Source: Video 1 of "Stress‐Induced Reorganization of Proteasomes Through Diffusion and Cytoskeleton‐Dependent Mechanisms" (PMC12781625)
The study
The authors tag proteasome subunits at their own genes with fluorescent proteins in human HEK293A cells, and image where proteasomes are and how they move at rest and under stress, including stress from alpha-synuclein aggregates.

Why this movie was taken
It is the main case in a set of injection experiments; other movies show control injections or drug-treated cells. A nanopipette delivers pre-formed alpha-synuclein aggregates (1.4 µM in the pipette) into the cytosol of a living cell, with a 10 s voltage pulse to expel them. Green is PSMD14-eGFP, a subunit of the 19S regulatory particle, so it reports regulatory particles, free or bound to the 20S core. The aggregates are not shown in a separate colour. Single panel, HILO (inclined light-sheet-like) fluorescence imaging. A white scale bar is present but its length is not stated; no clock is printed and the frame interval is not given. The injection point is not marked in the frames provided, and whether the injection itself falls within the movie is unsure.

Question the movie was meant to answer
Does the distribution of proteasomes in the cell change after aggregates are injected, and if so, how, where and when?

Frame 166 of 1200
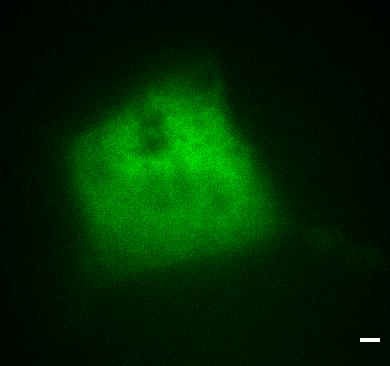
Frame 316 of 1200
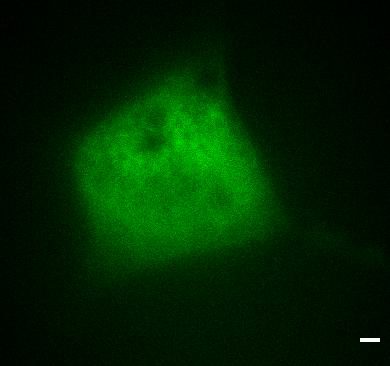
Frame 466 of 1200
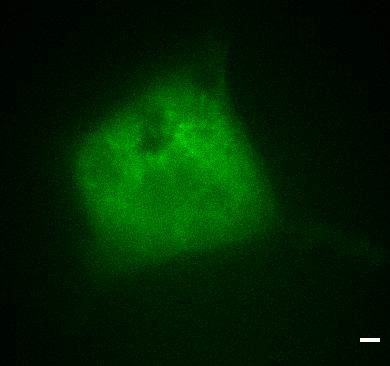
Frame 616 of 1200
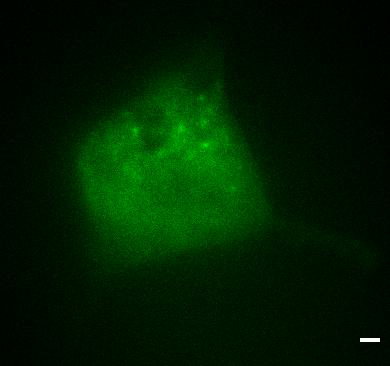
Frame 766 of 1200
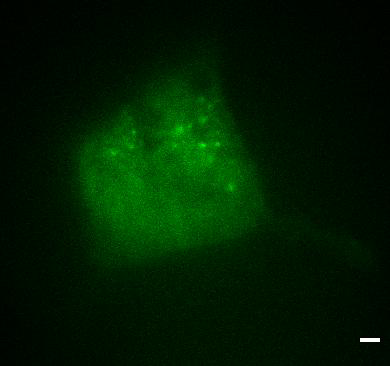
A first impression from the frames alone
Short-lived PSMD14 points precede the lasting foci, as in a nucleation lag. Frames show a dispersed pool for more than 400 frames. Small points then flash on both pocket flanks around frame 445 and are gone by frame 479. A point seen below the pocket at frame 514 is also gone by frame 548. The first lasting focus appears at about frames 490 to 514, and about eight are present by frame 616. A long lag, failed small clusters and then persistent ones is what nucleated condensation or threshold recruitment looks like (established in general). Simple binding to aggregates already spread through the cytosol should start gradually and without failed sites. That this cell crossed a threshold, for example of ubiquitinated substrate, is inference. The injection time is unknown, so the lag may instead be pre-injection baseline.

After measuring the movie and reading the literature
Early proteasome specks flicker where lasting foci form
In one cell, the two clearest early proteasome specks dimmed for a few dozen frames and then returned at the same spots as the first two lasting foci, so they do not show failed attempts at forming foci, although a few weaker specks elsewhere did not last.

What cannot be tested comes first. The aggregates are invisible here, the pulse frame and frame interval are unstated, there is one focal plane, and this is the only untreated aggregate-injected cell supplied. Cause and mechanism therefore stay open, and everything below concerns one cell.

Proteasomes stay dispersed for over a third of the movie. No spot passes the stricter threshold before about frame 455; 13-15 do from about frame 805. The late start is real, and three of three control movies (monomer, colcemid and latrunculin A) show no such build-up.

The small points seen at about frame 445 are also real. Both exceed all 300 comparison sites in the same window, and short events rise to 7.4 per 100 frames from at most 2.0 before. Weak short events are not specific, however: the colcemid cell shows 2.5-3.6 per 100 frames from its texture.

They did not simply fail. Two of two points on the pocket flanks return within about three pixels as the first two lasting foci, where about 3% of texture spots would fall by chance. The third example, below the pocket at frame 514, is faint but persists. Their compact contrast falls almost to baseline, yet their summed light does not: roughly two thirds of the gain remains at one site and one quarter at the other.

Two results limit this. Smooth growth does not reproduce the dips (0 of 120 simulations), so something reversible, or movement out of the light sheet, is needed. At lower thresholds four weak locations flashed and did not become lasting foci, and a general test of same-site return failed, 1 of 7. Those spots are at texture level, but they could include real failed clusters.

I favour gradual recruitment to fixed sites with flicker around the detection limit, at about 0.55. Six of eight established foci dip about as much or more but remain visible, so vanishing early does not demand a critical size. That none exists was not shown.

The delay may be seven to eight minutes if, as Fig 2A suggests by eye, time zero is near frame 1 and frame 900 is about 15 minutes. The paper states 'within minutes' without kinetics; Fig S7 counts foci at 24 hours. Transient clusters before lasting condensates are known for NELF, with much better statistics (PMC10427612). What remains new is small: same-site flicker at two newborn proteasome foci.

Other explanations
1. Nucleation with failed subcritical clusters (about 0.2). For: late start, staggered onsets (frames 415-967 at the lower threshold), and four weak locations that flash without lasting. Against: 2 of 2 points named on the pocket flanks return in place and the third persists. The weak spots are at texture level (0.094-0.168); (130,152) already flashed in frames 241-340 and lies in the pocket. No lifetime-against-size test is possible with so few events.
2. Movement of small foci in and out of the light sheet (about 0.4 as cause of the dips; compatible with the best reading). For: site 1 keeps about two thirds of its summed gain while losing compact contrast. Against: overall vacuole contrast is steady at 0.095-0.106, widening the search to 8 px does not fill the dip, and site 2 loses most of its gain.
3. Texture, noise or bleaching only (about 0.1 for the two main points, likely for the weak ones). For: raw peaks to 0.134 before frame 400; colcemid texture gives short events. Against: both points exceed 300/300 same-window sites.
4. The quiet period is pre-injection baseline (about 0.2). Against: Fig 2A's 0 min resembles the movie start and 15 min resembles frames 890-920 by eye, implying about 1 s per frame. The interval and pulse frame are unstated, so the roughly 7-8 min delay is inferred.

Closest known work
Nearest opened: PMC10427612 (passages): small transient NELF clusters precede lasting condensates in stressed living cells, with broad lag times and a threshold size, calibrated over many clusters. Same: transient precursors and staggered onset. Different: nuclear NELF, not proteasomes; here two clear events, one cell, no calibration, and no threshold shown. 
PMC9062979 (passages): same group's review proposing that proteasomes nucleate onto misfolded-protein condensates; no kinetics. 
PMC12781625 (source, opened): foci within minutes, no kinetics. 
Seen in search only: PMC6322900 (diffusive polyglutamine clusters before aggresome), PMC8633328 and PMC8467775 (nuclear proteasome foci). 
Ref 20, the companion study, did not appear in two searches and was not read, so it may hold the kinetics. 
Left as new: same-site flicker at two newborn cytoplasmic proteasome foci and a frame-level onset curve in one injected cell.

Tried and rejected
General site pre-marking: 1 of 7 short tracks against 7 of 43 texture tracks; rejected as a general rule (the second clear point is merged into its lasting focus at that threshold). 
Near-complete dispersal: my first reading from compact contrast; narrowed, because summed light keeps about two thirds (site 1) and one quarter (site 2) of the gain. 
Early candidate near (94,202): ambiguous, because texture spots occur beside that vacuole from frame 41. 
Spread from the approximate injection circle: r = -0.05. 
Hinge against power law: residual 1.81 against 2.70; shows a late start, not nucleation. 
Splices or intensity spikes: none found. 
Absence of any critical size: not claimed; it was not measurable.

